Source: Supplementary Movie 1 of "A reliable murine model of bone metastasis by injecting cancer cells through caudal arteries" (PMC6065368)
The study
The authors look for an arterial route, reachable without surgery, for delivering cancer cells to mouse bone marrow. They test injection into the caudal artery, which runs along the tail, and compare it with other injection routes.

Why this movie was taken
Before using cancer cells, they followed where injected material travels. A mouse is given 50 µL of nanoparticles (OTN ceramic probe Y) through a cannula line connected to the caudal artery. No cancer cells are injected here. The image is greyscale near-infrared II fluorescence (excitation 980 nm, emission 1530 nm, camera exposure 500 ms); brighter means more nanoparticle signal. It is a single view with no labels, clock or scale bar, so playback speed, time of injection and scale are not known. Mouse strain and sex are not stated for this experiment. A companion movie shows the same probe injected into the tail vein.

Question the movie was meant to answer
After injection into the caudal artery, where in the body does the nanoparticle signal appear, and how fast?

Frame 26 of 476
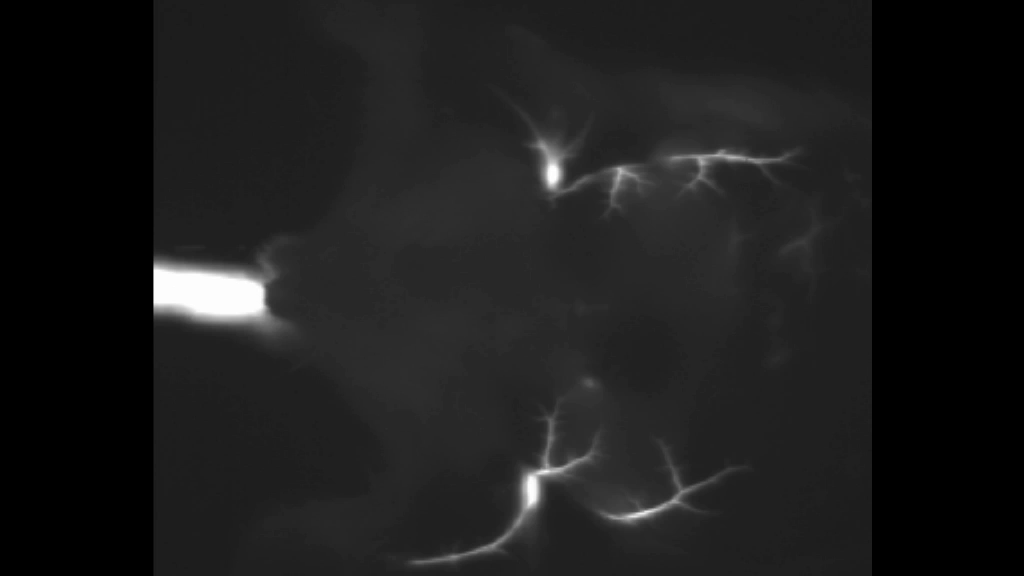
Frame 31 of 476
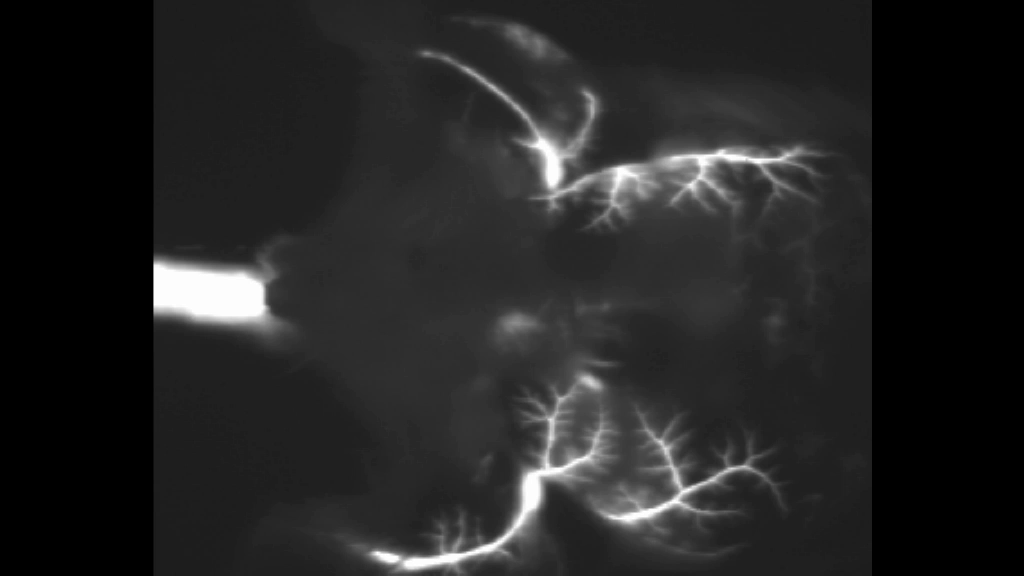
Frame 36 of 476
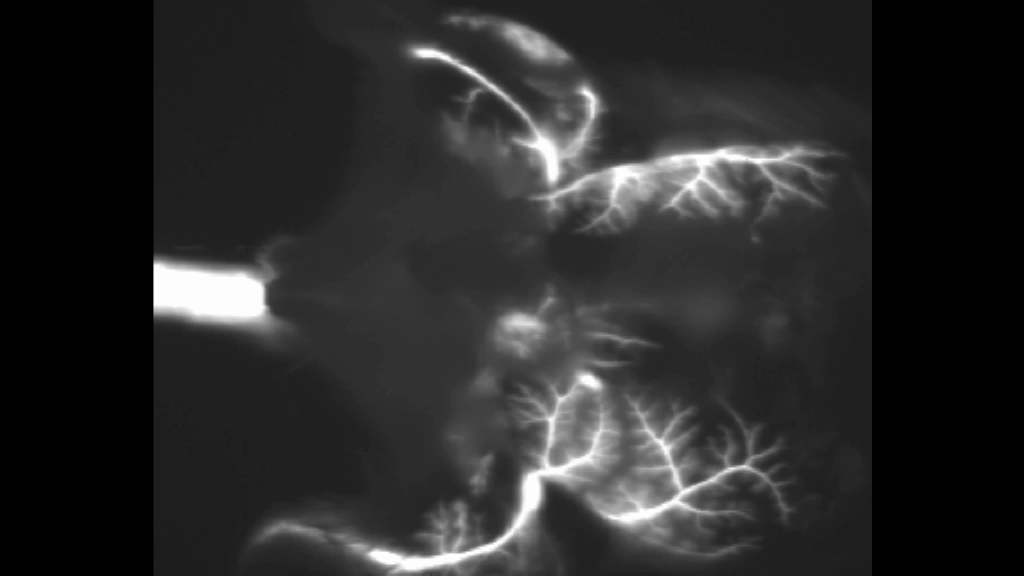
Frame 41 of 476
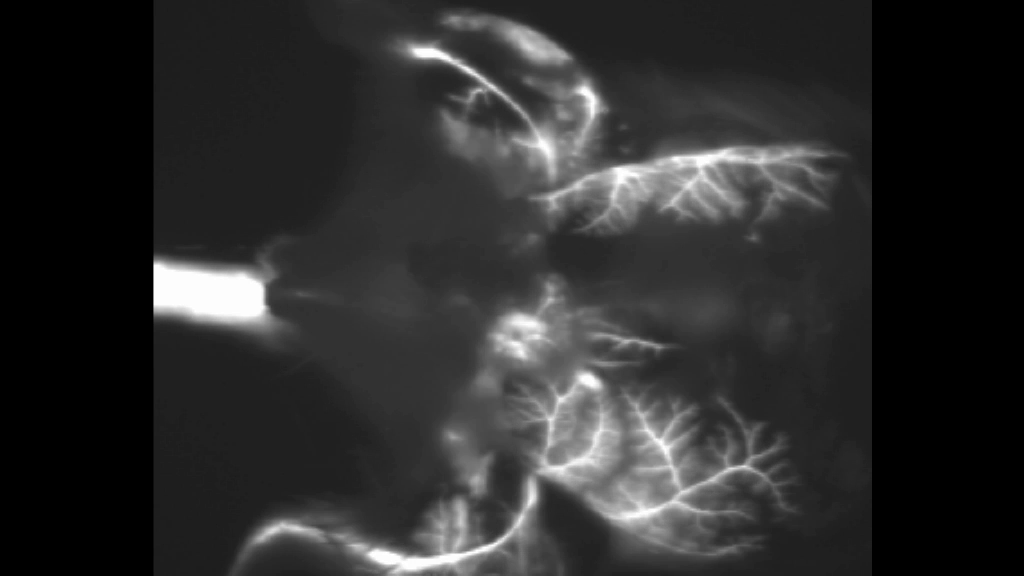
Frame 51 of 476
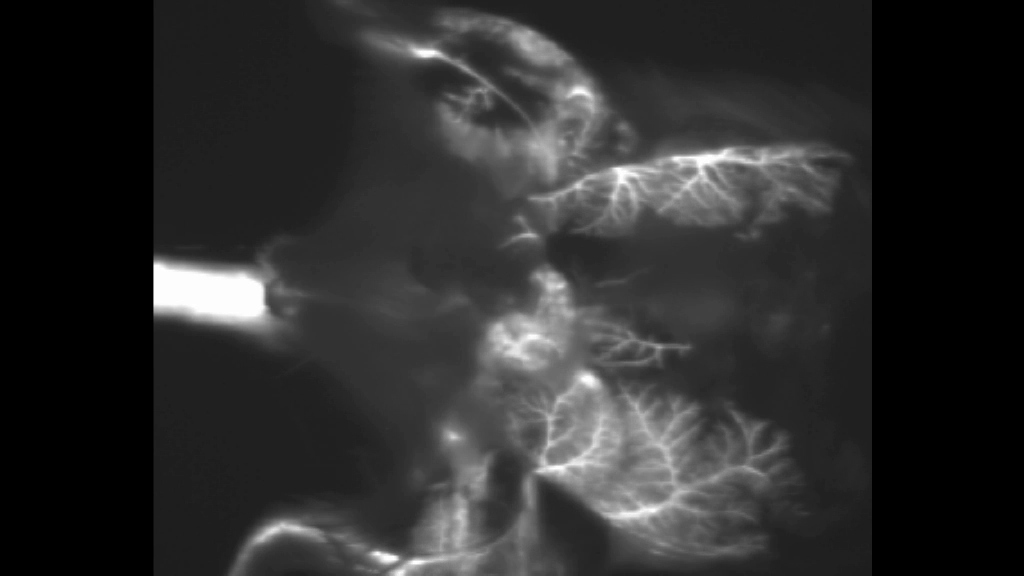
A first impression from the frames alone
A compact focus fills with the arteries, never clears, and later connects to fine vessels of the second outlet. Seen: a spot appears faintly at frame 26 and is bright by 31-36, where two branches of the arterial arcade approach each other. It stays compact to frame 471, while the arcade and neighbouring twigs fade almost completely. From about frames 91-121 a fine curved vessel leads from it toward the ladder of small vessels beside the midline, and a small dark patch sits next to it. The notes do not describe it. Established: a vessel seen end-on looks like a spot, and nipples and lymph nodes have dense, locally supplied vessels. Inference: it may be a perforating artery-vein pair crossing the body wall, an inguinal nipple if the mouse is female, a node, or a site of particle retention. Link to both early arterial and late venous networks favours a perforator or a small vascular organ. If particles are retained here, it would be a local trap unrelated to marrow.

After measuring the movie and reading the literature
Persistent bright groin spot is probably an end-on vessel
A small spot that lights up early and stays visible at the groin edge of one mouse's belly wall is most likely an ordinary blood-vessel bundle seen end-on, because it fills with the arteries, fades within the range of other vessels, and has similar, though less lasting, counterparts in a second mouse.

The decisive tests, tilted imaging and dissection, cannot be run on this file. What follows rests on one lasting focus in one mouse, with two related foci in a second.

After caudal-artery injection, belly-wall vessels fill as a branching tree. At the inner tip of its first arcade a compact spot appears. It is real: there is no mark before injection, it rises from frame 26, clips at frames 36-61, and then keeps its place and size.

'Never clears' is too strong. Ring-subtracted signal falls from 162 to 60 while the arcade limbs drop to about 4-13 by frames 151-201. From frame 201 to 471 the spot keeps 62-63%, whatever background size is used. Same-side limb vein points keep 44-55%, so the spot is slower than these. Yet among automatically found vessel points 18 of 39 others keep more than it does, including 5 of 21 on its own side. Trapping is not needed, though a small retained fraction is not excluded.

Does it come from depth? At frame 26 signal along both surface limbs fades before rising again at the spot. That suggests a feed from below. The same test in the tail-vein mouse went the other way: the limbs lit first, and the foci overtook the adjoining path only later. So clear early independent filling holds for 1 of 3 foci, and I lowered the probability of a through-wall vessel to about 55%. A simple bend where two limbs meet remains a live rival.

The late link is weaker than described. A fine vessel brightens first at its spot end and then toward the ladder, as drainage might. Contact with the spot is marginal at frames 91-101 and absent by 121.

The source figure helps with identity. Its bright-field panel shows the skin reflected, and approximate mapping puts the spot at the inner rear edge of the abdominal muscle. A nipple is very unlikely. Published anatomy describes an arterial split near the inguinal ligament that would fit, but naming the vessel is inference.

Similar apex foci occur on 3 of 4 sides in two mice; the other side of movie 1 has none. The two in the tail-vein mouse fade to about a third of peak, so lasting brightness does not repeat.

The paper shows the spot unmarked in Fig 1b and does not discuss it. I judge it an ordinary vessel seen end-on, about 70% likely, of low interest and with little bearing on delivery to marrow.

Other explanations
1. Bend or superposition where the two surface limbs meet, without a deep vessel (about 15%, counted within 'end-on'): favoured by the IV limbs lighting first; does not explain the frame-26 island in movie 1.
2. Lymph node or small gland/fat lobule with dense vessels (about 12%): the node lies laterally in inguinal fat whereas this spot is medial; not excluded without histology.
3. Local particle retention (about 10%): for, slower fall than same-side limb veins (0.62-0.63 versus 0.44-0.55) and faster fading of the IV foci; against, 18 of 39 other points retain more and it fills with the arteries.
4. Leak at a vessel cut in skin dissection (about 3%): a leak should spread; FWHM stays about 16 px and intensity falls.
5. Inguinal nipple (<3%): ventral skin appears reflected; sex not stated.
6. Reflection or fixed mark (<1%): absent before injection.

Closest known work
Nearest opened: PMC3875518 (passages), mouse hindlimb arterial anatomy. Same: external iliac gives the pudendoepigastric trunk just proximal to the inguinal ligament, splitting into caudal epigastric (abdominal wall) and external pudendal (medial, to perineum) arteries. Differs: anatomy, not contrast timing; a lasting focus is not in the passages read.
PMC7334391 (passages): caudal-artery 4T1 cells also grew at inguinal fat pads, attributed to mammary origin and feeding vessels. Same route and region; differs: tumours, no vessel focus.
PMC6065368 (source): same movie, focus not reported.
PMC3392148, PMC8875559 (search openings only): human indocyanine green angiography locating perforators.
What is left as new: only the time course of one focus in one mouse.

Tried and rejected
Fixed mark: none before injection. Saturation: decay compared only from frame 201. ROI and background size: spot ratio unchanged over four settings. Exceptional retention: not supported across 39 other points, but not identical to limb veins. Early island in the IV mouse: not repeated, limbs light first. Partner on the other side of movie 1: not seen. Clear dark gap in the link: present in the high-pass kymograph but only a shallow dip in raw pixels at 91-101. Movie 3: white light.

